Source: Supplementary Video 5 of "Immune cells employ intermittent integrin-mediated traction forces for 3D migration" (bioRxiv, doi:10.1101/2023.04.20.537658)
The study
The authors study how human immune cells migrate through three-dimensional fibre networks (human amniotic membrane and reconstituted collagen gels), measuring cell speed, directional persistence and the mechanical interaction between cells and the surrounding matrix.

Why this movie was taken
It is an example of cell movement in collagen with the fibres imaged at the same time. Two human natural killer (NK) cells, expanded ex vivo from donor blood cells with IL-2 and feeder cells, are embedded in a 1.2 mg/ml collagen gel (rat tail and bovine skin collagen). No drug treatment is mentioned. Cyan is calcein, a dye that fills the cells; white is the confocal reflection signal of the collagen fibres. There is a single panel with both channels overlaid. Frames are 15 s apart; the printed clock (h:min:s) runs from 00:00:00 to 00:15:30. Scale bar 20 µm. Whether each frame is a single plane or a projection is not stated.

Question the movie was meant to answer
How do the position and shape of each cell change over time, and do the surrounding collagen fibres move or stay still, when and where?

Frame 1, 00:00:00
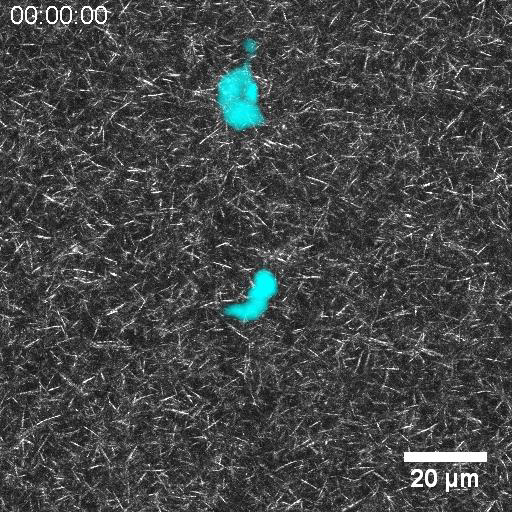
Two NK cells sit in a mesh of collagen fibrils whose pores are probably, in places, narrower than the cell body. NK cells patrol tissue for infected or transformed cells. In other work, lymphocytes in 3D gels move in an amoeboid way: actin pushes the front into gaps, myosin II contracts the rear, and the nucleus, the stiffest part, has to be squeezed through. They often need little integrin adhesion and no matrix digestion. The movie asks whether such cells slip through existing gaps, or also push and pull on the fibres, and whether any displaced fibres spring back.

Both cells are already polarised. The upper one has a broad body about 16 µm long, with a dimmer zone inside that may be the nucleus or a vacuole, and a small calcein-filled knob about 5 µm off one end on a thin neck, plausibly a trailing uropod or a tether snagged on fibres. The lower cell is narrower and bent, a rounded lobe joined to a tapering end, as if moulded around an obstacle. One frame cannot say which end leads. The collagen looks randomly oriented, with no clear alignment or bundling towards either cell, though reflection under-reports steeply tilted fibres, so lasting remodelling is not evident at the start.

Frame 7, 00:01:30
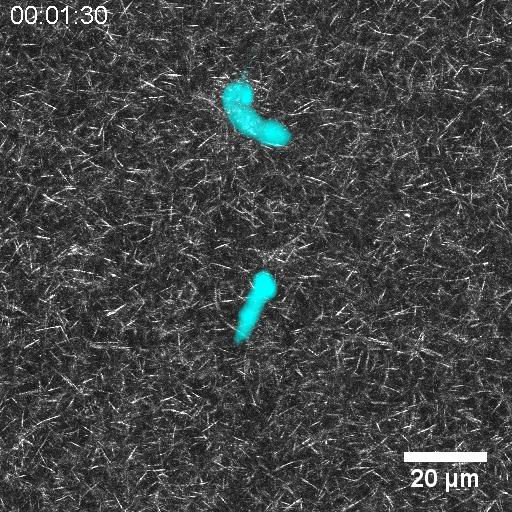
The upper NK cell has begun to migrate, and its front is the end opposite the knob, which supports reading the knob and neck as a trailing uropod. A small bud appears at that end within the first 30 s, then elongates and swells into a lobe about 7 µm ahead of the old edge. The rear follows by roughly 4 µm, its knob fading and tether thinning. The broad body becomes a bent, narrower cylinder, probably as actin pushes the front into a gap and rear myosin II contraction drives cytoplasm after it.

The cell is already straining the collagen. Fibres beside its rear shift up to about 0.9 µm in the direction of travel, while fibres 20–30 µm ahead of its front shift about 0.3 µm back toward it, mostly after 00:01:00. Opposed shifts at the two ends fit a cell that pulls inward on the network, and are hard to explain by tilt or focus.

The lower cell is choosing a path: within about 30 s it withdraws its sideways arm, then extends a new one about 6 µm further downward, while its rounded lobe stays put. The earlier bend was therefore more likely a temporary probe than moulding around an obstacle. Collagen below it is still.

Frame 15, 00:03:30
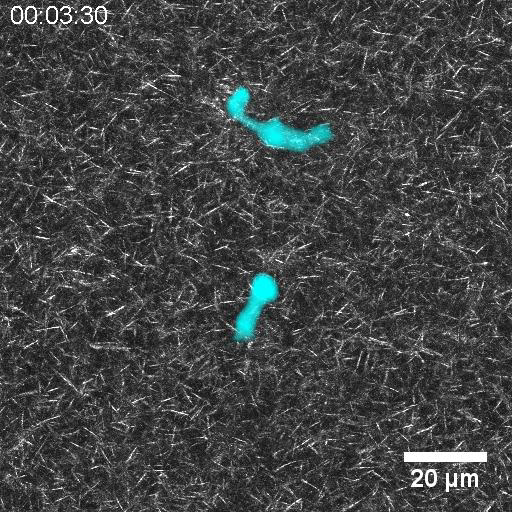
The upper NK cell advances front first while its rear stays held, so it stretches instead of translating. The front gains about 10 µm in 2 minutes and the rear edge only about 2 µm, lengthening the cell from roughly 20 to over 30 µm along its curve. Between them a neck narrows to 2–3 µm as the rear lobe shrinks and the forward body fills, suggesting that cytoplasm passes through a tight gap, probably with the nucleus already ahead. Late on, the front broadens and the mid-body sprouts a side bud. Within 15 s one leading arm turns and extends while the bud shrinks, consistent with competing protrusions.

The cell pulls the network in from both ends. Collagen 20–30 µm ahead of the front has now moved about 0.5 µm toward it since the start, and collagen 20–30 µm behind the rear about 0.4 µm, as expected if an anchored cell contracts along its length. Fibres under the old body position also shift, by up to about 1 µm and away from it, through pushing or relaxation of earlier strain.

The lower cell is still probing: its arm retracts about 4 µm, a short side bud comes and goes, then the blunt arm re-extends. Its lobe rounds up but hardly moves, so the earlier arm was not a committed path.

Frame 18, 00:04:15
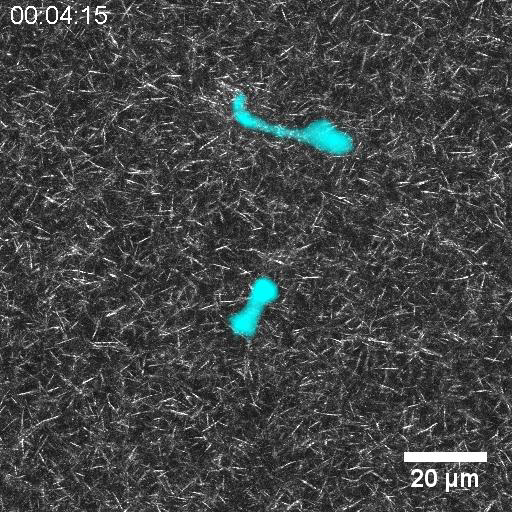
The upper NK cell is now moving its contents into the committed front. The wide front sends out a narrower tip in a new direction, and within about 30 s the bulk of the calcein-filled cytoplasm pours into it, making a rounded lobe. The front edge advances about 5 µm, the thickest part of the body over 10 µm, and the rear only about 2 µm. The old mid-body collapses into a thin tail, so the nucleus, if it lay there, has probably passed forward too. The rear lobe thins but stays bent around the same spot, suggesting a snag or adhesion still to be released.

The transfer comes with a stronger pull. Collagen ahead of the front shifts a further 0.3–0.4 µm back toward the cell, mostly between 00:03:45 and 00:04:15, so the front probably grips the fibres as the body contracts up to it. Fibres behind the rear creep inward by about 0.1 µm more.

The lower cell shortens by about 2 µm as its arm tip pulls back and spreads into a foot and its lobe shifts slightly toward it. The collagen around it makes no inward shift, so this retraction transmits little detectable force to the network.

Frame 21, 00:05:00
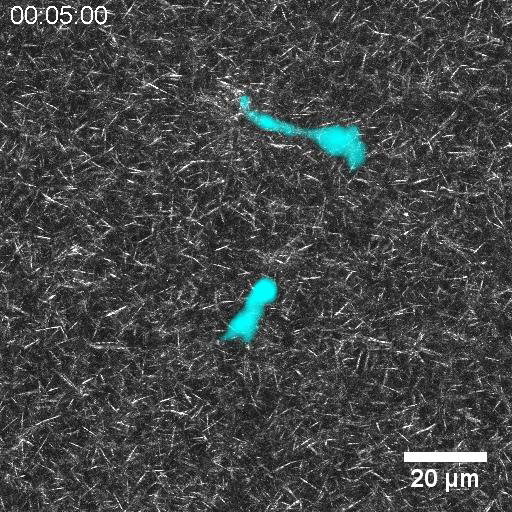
The upper NK cell is steering and draining its tail at the same time. Its front first pushes straight on, then from about 00:04:45 bends downward into a dimmer, probably thinner protrusion. By 00:05:00 this reaches about 4 µm below the old front, leaving a blunt corner where the front had been, as expected if actin growth shifts to an easier gap. The thick body follows by about 3 µm. Behind it, a small bulge of cytoplasm slides roughly 4 µm along the tail, away from the rear tip, which shrinks to a knob on a thin neck and moves only 1–2 µm. Rear contraction is probably emptying the uropod before it detaches.

The collagen keeps being drawn in at both ends, most abruptly between 00:04:45 and 00:05:00. The total shift toward the cell since the start is now about 0.7 µm 20–30 µm behind the rear and about 1.2 µm at a similar distance ahead of the front. The pull is therefore at least as strong in front as behind, and it loads the held rear while the front steers.

The lower cell re-extends its foot by about 2 µm while the lobe stays put. The foot ends in two prongs, perhaps straddling a fibre, and the collagen beyond it does not move toward the cell.

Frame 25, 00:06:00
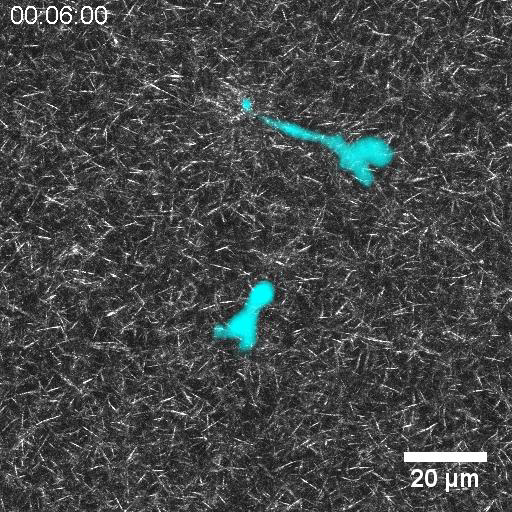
The upper NK cell is testing two paths at its front while its tail empties. Its downward protrusion widens by 00:05:30, then splits. One branch narrows and grows about 5 µm downward, while the other swells into a rounded lobe about 6–7 µm ahead of the old edge. By 00:06:00 this lobe holds much of the front's cytoplasm and the old blunt corner has collapsed into a neck, so the lobe is the likelier winner, perhaps straddling a fibre obstacle with its rival. The tail's bulge slides forward about 7 µm, but the rear knob moves less than 1 µm, and its calcein link to the cell fades to a faint thread, as a stretched tether would.

Tension on the matrix keeps rising: collagen 20–30 µm behind the rear is drawn in by a further 0.3 µm, to about 1 µm in total, and collagen ahead of the front is pulled back by another 0.3 µm. The bright fibres around the knob lie in this moving region and show no recoil.

The lower cell's two prongs diverge and each lengthens by about 2 µm, as its foot fills and its lobe follows by about 1–1.5 µm through a slimmer waist: still probing, but beginning to shift forward. The collagen below it barely moves.

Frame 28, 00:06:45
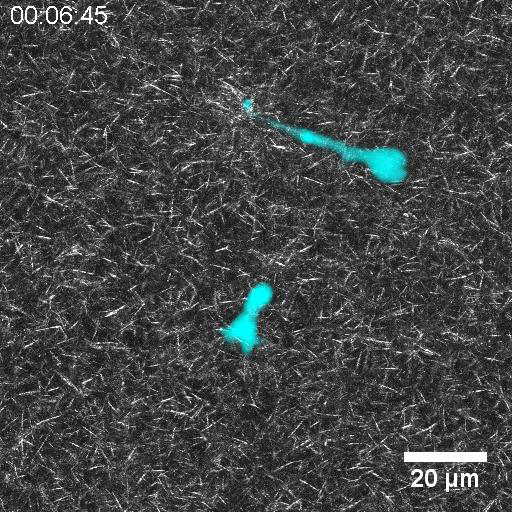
The upper NK cell has resolved its two-path choice in favour of the rounded lobe. Its downward branch collapses within 15 s, while a small side bud appears behind it, lasts through 00:06:30 and is then absorbed. The winning lobe turns obliquely downward and gains the cytoplasm, moving about 5 µm while its leading edge gains about 4 µm. The former front thins into a neck, so the lobe probably now carries the nucleus. The tail's bulge slides forward about 3 µm, but the rear knob stays put, and the calcein thread joining it to the tail grows fainter as it stretches.

Withdrawing one branch eases the pull in front. Collagen flanking the front, drawn back until now, moves forward again by about 0.2–0.4 µm, either relaxing or carried along by the advancing lobe. Collagen 20–30 µm behind the rear is still drawn in by about 0.1 µm, so the rear stays loaded.

The lower cell is still probing: its sideways prong retracts 2–3 µm as the downward one extends about 2 µm, then the latter shortens and small side tips return. Its lobe shifts less than 1 µm, so the earlier forward shift has not become sustained migration.

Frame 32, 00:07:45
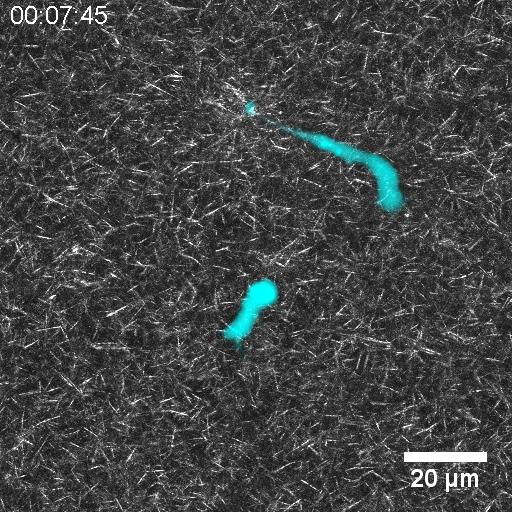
The upper NK cell makes a sharp turn, remoulding its rounded front into a narrower passage. A tip emerges from the lobe's lower side by 00:07:00 and lengthens steadily, gaining about 7 µm downward over the minute. From 00:07:15 the lobe, about 8 µm wide, is drawn out into a bent cylinder about 5 µm wide, as expected if actin opens the way and the nucleus deforms to follow. The tail's bulge slides about 4 µm forward, while the knob shifts about 1 µm toward the cell and its thread grows fainter.

A tether under tension explains this, because the matrix moves with it: collagen 20–30 µm behind the knob creeps a further 0.1 µm or so toward the cell, to about 1.2 µm in total, and shows no recoil. Collagen ahead of the front shifts little as a whole, so most of the new strain is at the rear.

The lower cell withdraws its foot: the downward prong goes first, then the sideways one shrinks, leaving only a faint wisp below. Its lobe swells from about 5.5 to 7 µm and edges about 1 µm away from the foot, suggesting cytoplasm flowing back and perhaps a polarity reversal.

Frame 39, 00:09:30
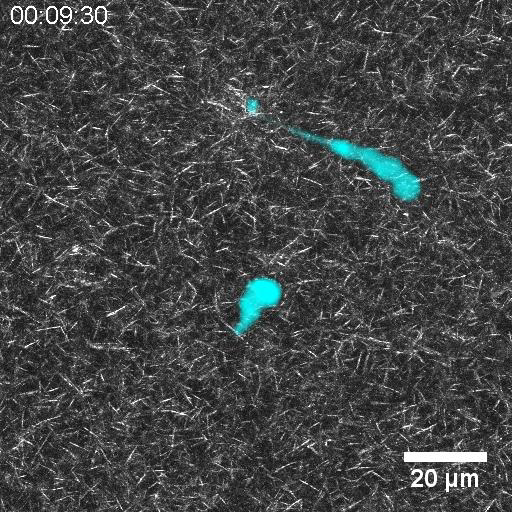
The upper NK cell abandons its downward passage and rebuilds its front in another direction, so the turn described at 00:07:45 was another probe, not a committed route. Its tip first swells into a lobe and gains about 2 µm by 00:08:15–00:08:30, as cytoplasm fills it. By 00:09:00 the front has pulled back and become lumpy, with a side bud and a bulge at the old bend; the retraction reaches about 6 µm by 00:09:15. A lobe then grows about 4 µm sideways, and the body straightens roughly in line with its tail. Loss of actin support with cortical contraction, perhaps after meeting a tight pore, would explain this. The tail's bulge slides 4–5 µm forward by 00:08:30, then stalls, while the knob and faint thread stay put.

Rebuilding the front does not unload the matrix. Collagen 20–30 µm behind the knob creeps another 0.2 µm toward the cell, to about 1.4 µm in total, and collagen beyond the front is drawn in by about 0.2 µm, so the cell still holds both ends under tension.

The lower cell's foot shrinks to a single tapered tip as its lobe widens by about 1 µm. This rear-like tip fits a polarity reversal, but no new front has formed opposite it.

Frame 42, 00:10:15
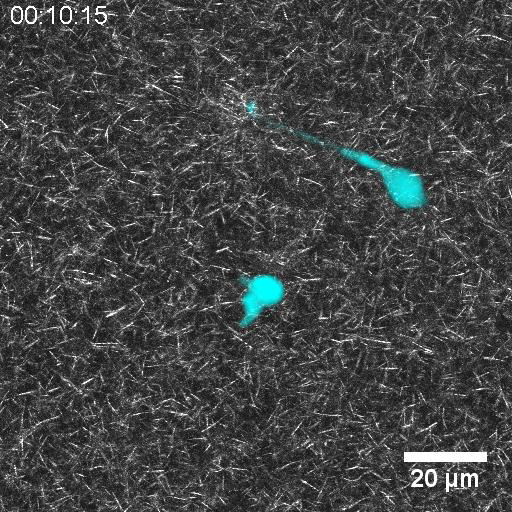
The upper NK cell has gathered its body into the new sideways front: by 00:09:45 the lumpy cylinder behind the front collapses into a neck, and its cytoplasm fills a lobe about 8–9 µm wide. This fits contraction behind a nucleus-containing front. The leading edge gains only about 2 µm, nearly all by 00:10:00. Its tip then shifts from the lower side toward the outer corner, so steering continues. The stalled tail bulge moves again, sliding about 6 µm forward as it slims, while the knob stays put but shrinks and dims. A faint thread still reaches it, suggesting an anchored tether being drained, though focus change could contribute to the dimming.

The matrix is now strongly loaded. Collagen 20–30 µm behind the knob sits about 1.5 µm nearer the cell than at the start, and fibres close to the new front are drawn up to 0.7 µm toward it. Pulling at both ends may explain why the leading edge stalls.

The lower cell's old foot withdraws about 2 µm. By 00:10:00 a small bud appears on the lobe's flank, extending to a dim 2–3 µm protrusion by 00:10:15. This supports repolarisation, but the lobe shifts less than 1 µm and the bud is sideways rather than opposite the foot.

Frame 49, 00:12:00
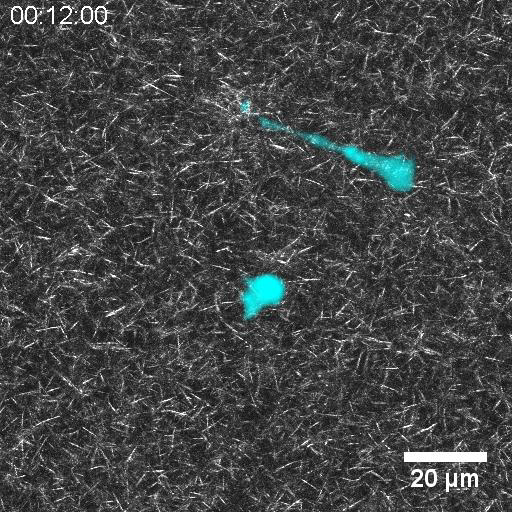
The upper NK cell loses traction and slips back, and the stretched collagen springs back with it. Fibre recoil starts between 00:10:45 and 00:11:00, is mostly over by 00:11:30, and reaches far: collagen 20–30 µm behind the knob moves about 0.6 µm away from the cell, undoing nearly half of its accumulated shift, while collagen beyond the front moves about 0.5 µm the other way. Relaxation at both ends together means the cell's inward pull dropped while the matrix was elastically stretched, probably because the front lost its hold or contraction eased.

The knob rides this recoil, shifting about 1.5 µm away from the cell. At the front, the lower edge pulls in from 00:11:00 while the outer corner sprouts a bud that gains about 2 µm until 00:11:15; the front then withdraws about 5 µm. The lobe shrinks as calcein refills the thinned tail, whose bulge slides about 3 µm rearward, so the draining reported earlier was reversible. A visible gap separates knob from tail, so tether breakage is possible, though a snapped tail should retract rather than refill.

The lower cell's foot shortens by about 2 µm, and its flank bud is largely absorbed by 00:12:00. Its lobe stays put, so repolarisation is not confirmed.

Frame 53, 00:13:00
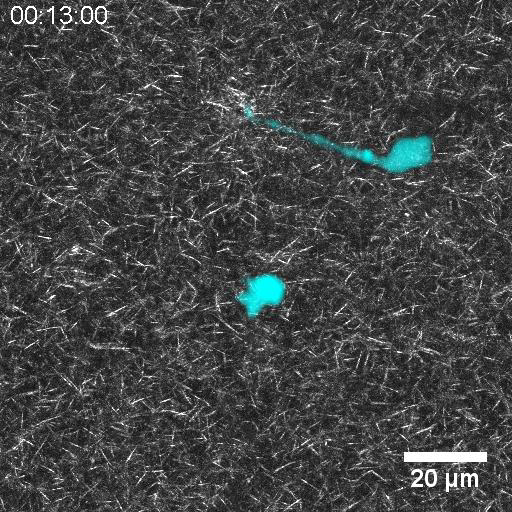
The upper NK cell regains traction from the side of its front that had budded at 00:11:00, then loads its rear tether again. By 00:12:15 a pointed protrusion emerges there. It gains about 4 µm by 00:12:30, then stalls as cytoplasm fills it into a broad lobe. The opposite corner withdraws by a similar distance, leaving a sharp bend and a tight neck, as expected if contraction pushes the body, probably with the nucleus, after the new front.

The collagen is pulled in again, mostly after 00:12:30. Fibres 20–30 µm behind the knob move about 0.5 µm back toward the cell, recovering most of the shift lost in the recoil, and the bright fibres converge more clearly on the knob. That the same fibres move in, out and in again shows an elastic matrix loaded repeatedly. The knob moves with them, 1–2 µm toward the cell.

Behind the neck, a small bulge slides about 3 µm forward and the tail thins, so draining resumes. A faint calcein thread now reaches the knob, arguing against the tether breakage considered earlier.

The lower cell's foot sprouts a side tip of about 1.5 µm while its lobe stays put: still probing.

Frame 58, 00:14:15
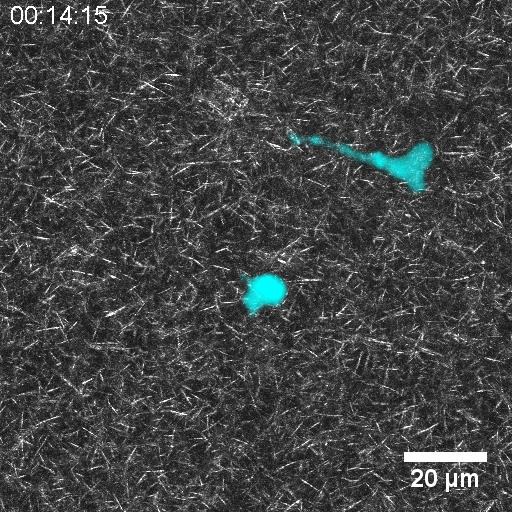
The upper NK cell finally frees its rear. Its knob moves only slightly until 00:13:15, when the knob jumps about 6–7 µm toward the body within 15 s, then slows, for about 12 µm in total. The tail shortens by roughly a third and stays calcein-filled to its tip. An adhesion gave way, or the uropod was pulled out of a tight pore that had trapped it; the movie cannot tell which.

The collagen recoils over a wide area at that moment. Fibres 20–30 µm behind the old anchor spring about 1.4 µm away from the cell, more than half of it in the first 15 s and nearly all within 45 s, and end close to where they began. Fibres beyond the front also relax, by about 0.7 µm, and keep part of their shift. The cell had therefore been holding an elastic network under tension between its two ends. The bright converging fibres open into a diffuse patch at the old anchor, which stays disordered, so rearrangement remains close to it.

Release does not propel the front at once: its favoured corner holds position as the lobe narrows into a bent cylinder. From 00:14:00 a second lobe grows about 4 µm downward, again giving two competing protrusions.

The lower cell retracts its side tip by 1–2 µm while its lobe stays put.

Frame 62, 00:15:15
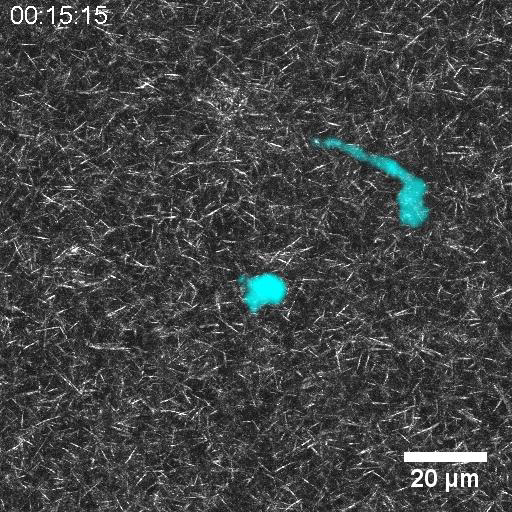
The upper NK cell commits to its downward lobe and, with its rear freed, finally moves as a whole. Its competing corner collapses by 00:14:45 while the winning lobe advances about 2 µm every 15 s, roughly 8 µm in all, and takes in the cytoplasm. The former front becomes a sharp bend, suggesting that rear and cortical contraction drive the body, probably with the nucleus, around it. The tail tip follows by 5–6 µm, mostly after 00:14:45, and cell length changes little, unlike the earlier stretching around a held rear.

The cell now advances without visibly pulling on the network. Collagen moves by only about 0.2 µm or less anywhere during this minute, although the front goes as fast as in its earlier pulling phases, so strong traction is not needed for this step. A bright fibre spot just ahead of the advancing lobe holds position until the cell covers it at 00:15:00, favouring passage through an existing gap over strong pushing there. The old anchor patch remains diffuse, so some fibres there are rearranged or tilted.

The lower cell's foot shortens by about 1 µm and a faint bud beside it grows by about as much, while its lobe stays put: it remains stalled.

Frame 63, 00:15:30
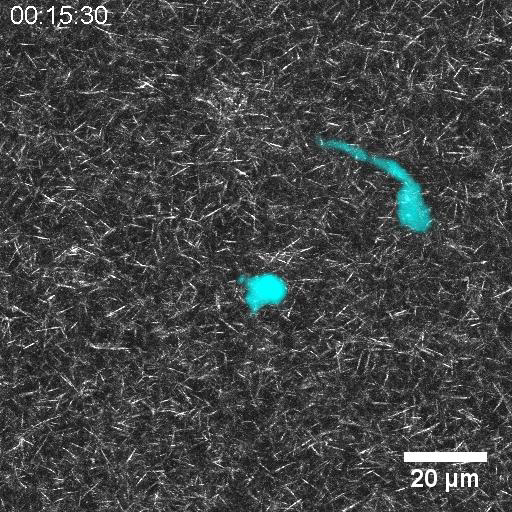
The upper NK cell finishes its turn by emptying the old front into the new one. The shoulder left at the sharp bend disappears within 15 s, and its cytoplasm joins a smooth, pear-shaped body that tapers into the tail. The leading edge gains a little over 1 µm, slower than in the preceding minute, while the tail tip follows by about 1 µm. This fits cortical contraction pressing the body, probably with the nucleus, past the bend while the freed rear keeps pace. A bright collagen spot at the tail tip appears to shift with it, perhaps a fibre being dragged, though one 15 s step cannot exclude a different fibre coming into view.

The lower cell keeps its lobe in place, with its small bud and tapered foot almost unchanged, so it ends the movie stalled.

The collagen is almost motionless in this step, and the wide field behind the old anchor is back near its starting position, so most of that deformation was elastic. Recovery is not complete everywhere: fibres beneath the upper cell's first position stay displaced by about 1 µm, some beyond its front by roughly half that or more, and the old anchor patch remains diffuse.

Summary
NK cells search tissue by amoeboid migration. In general, actin drives protrusions into gaps, myosin II contraction brings the rear, and the nucleus must deform to follow. This movie shows the shape changes and the fibres, but not actin, myosin or the nucleus.

The upper cell polarised by 00:01:30, then stretched as its front advanced while its rear stayed held near its original body position. Its front repeatedly split, filled one branch with cytoplasm and dropped the other (00:05:30–00:06:45). It entered and abandoned a downward passage (00:07:00–00:09:15), reached almost 50 µm in length by about 00:10:30, slipped back (00:11:00–00:12:00), then regained ground. Its rear released after 00:13:15, and from 00:14:15 the whole cell moved together. Its body ended about 50 µm from its start.

The lower cell extended and withdrew a foot, then shortened into a rounder body by 00:13:00. Its lobe widened but barely moved.

The upper cell drew collagen in from both ends over tens of micrometres. The network partly sprang back when the cell slipped and largely recovered behind the rear when it released.

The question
The movie answers clearly for cell position and shape, and for fibre motion in the imaged plane. The upper cell migrates by elongating, turning and shortening; the lower cell probes, rounds up and stays.

The collagen moves around the upper cell. Fibres ahead of the front and behind the rear shift toward the cell from 00:01:00 onward. By 00:10:15 collagen 20–30 µm behind the held rear has moved about 1.5 µm. It recoils by about 0.6 µm at 00:10:45–00:12:00, mostly by 00:11:30, is pulled in again by 00:13:15, when about a quarter of the field is displaced by more than 1 µm, and springs back about 1.4 µm within 45 s of the rear's release. Fibres ahead of the front relax at the same times but keep part of their shift. From 00:14:15 the cell advances with almost no fibre motion.

The lower cell shows no inward pull of its own; collagen below it is nearly still, and the shifts between the cells are strongest toward the upper cell. Collagen under the upper cell's first position stays displaced by about 1 µm, and motion in depth is not measured.

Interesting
1. The upper cell pulls with both ends, not just its rear: early on, fibres ahead of the front move as far as those behind. Both sets of fibres relax together, as expected if one contractile cell spans two grips. I am confident in the motion, but not in the grips: the rear could be bound by adhesions or wedged in a narrow pore, and many immune cells can move without integrins (PMC10232366). Testing: volumetric fibre tracking with integrin or myosin II inhibition and laser cutting of the tail.

2. The upper cell seems to switch modes. While its rear is held it strains the matrix; once freed, it advances about 2 µm every 15 s with almost no fibre motion. Pulling may be a response to being trapped rather than the usual way of moving; that is my guess from one event. Testing: vary pore size and score fibre motion against rear trapping in many cells.

3. The upper cell's cytoplasm flows reversibly: the tail drains, then refills as fibres recoil and the front withdraws. Loss of tension and cortical pressure could both contribute. Testing: label the nucleus, F-actin and myosin, and locally photoactivate Rac or RhoA.

4. The lower cell rounds up in similar-looking collagen without pulling. Local confinement, weaker polarity, an ordinary pause or movement in depth could explain it. With one cell of each kind, confidence is low. Testing: longer 3D tracking of many cells with viability and activation markers.

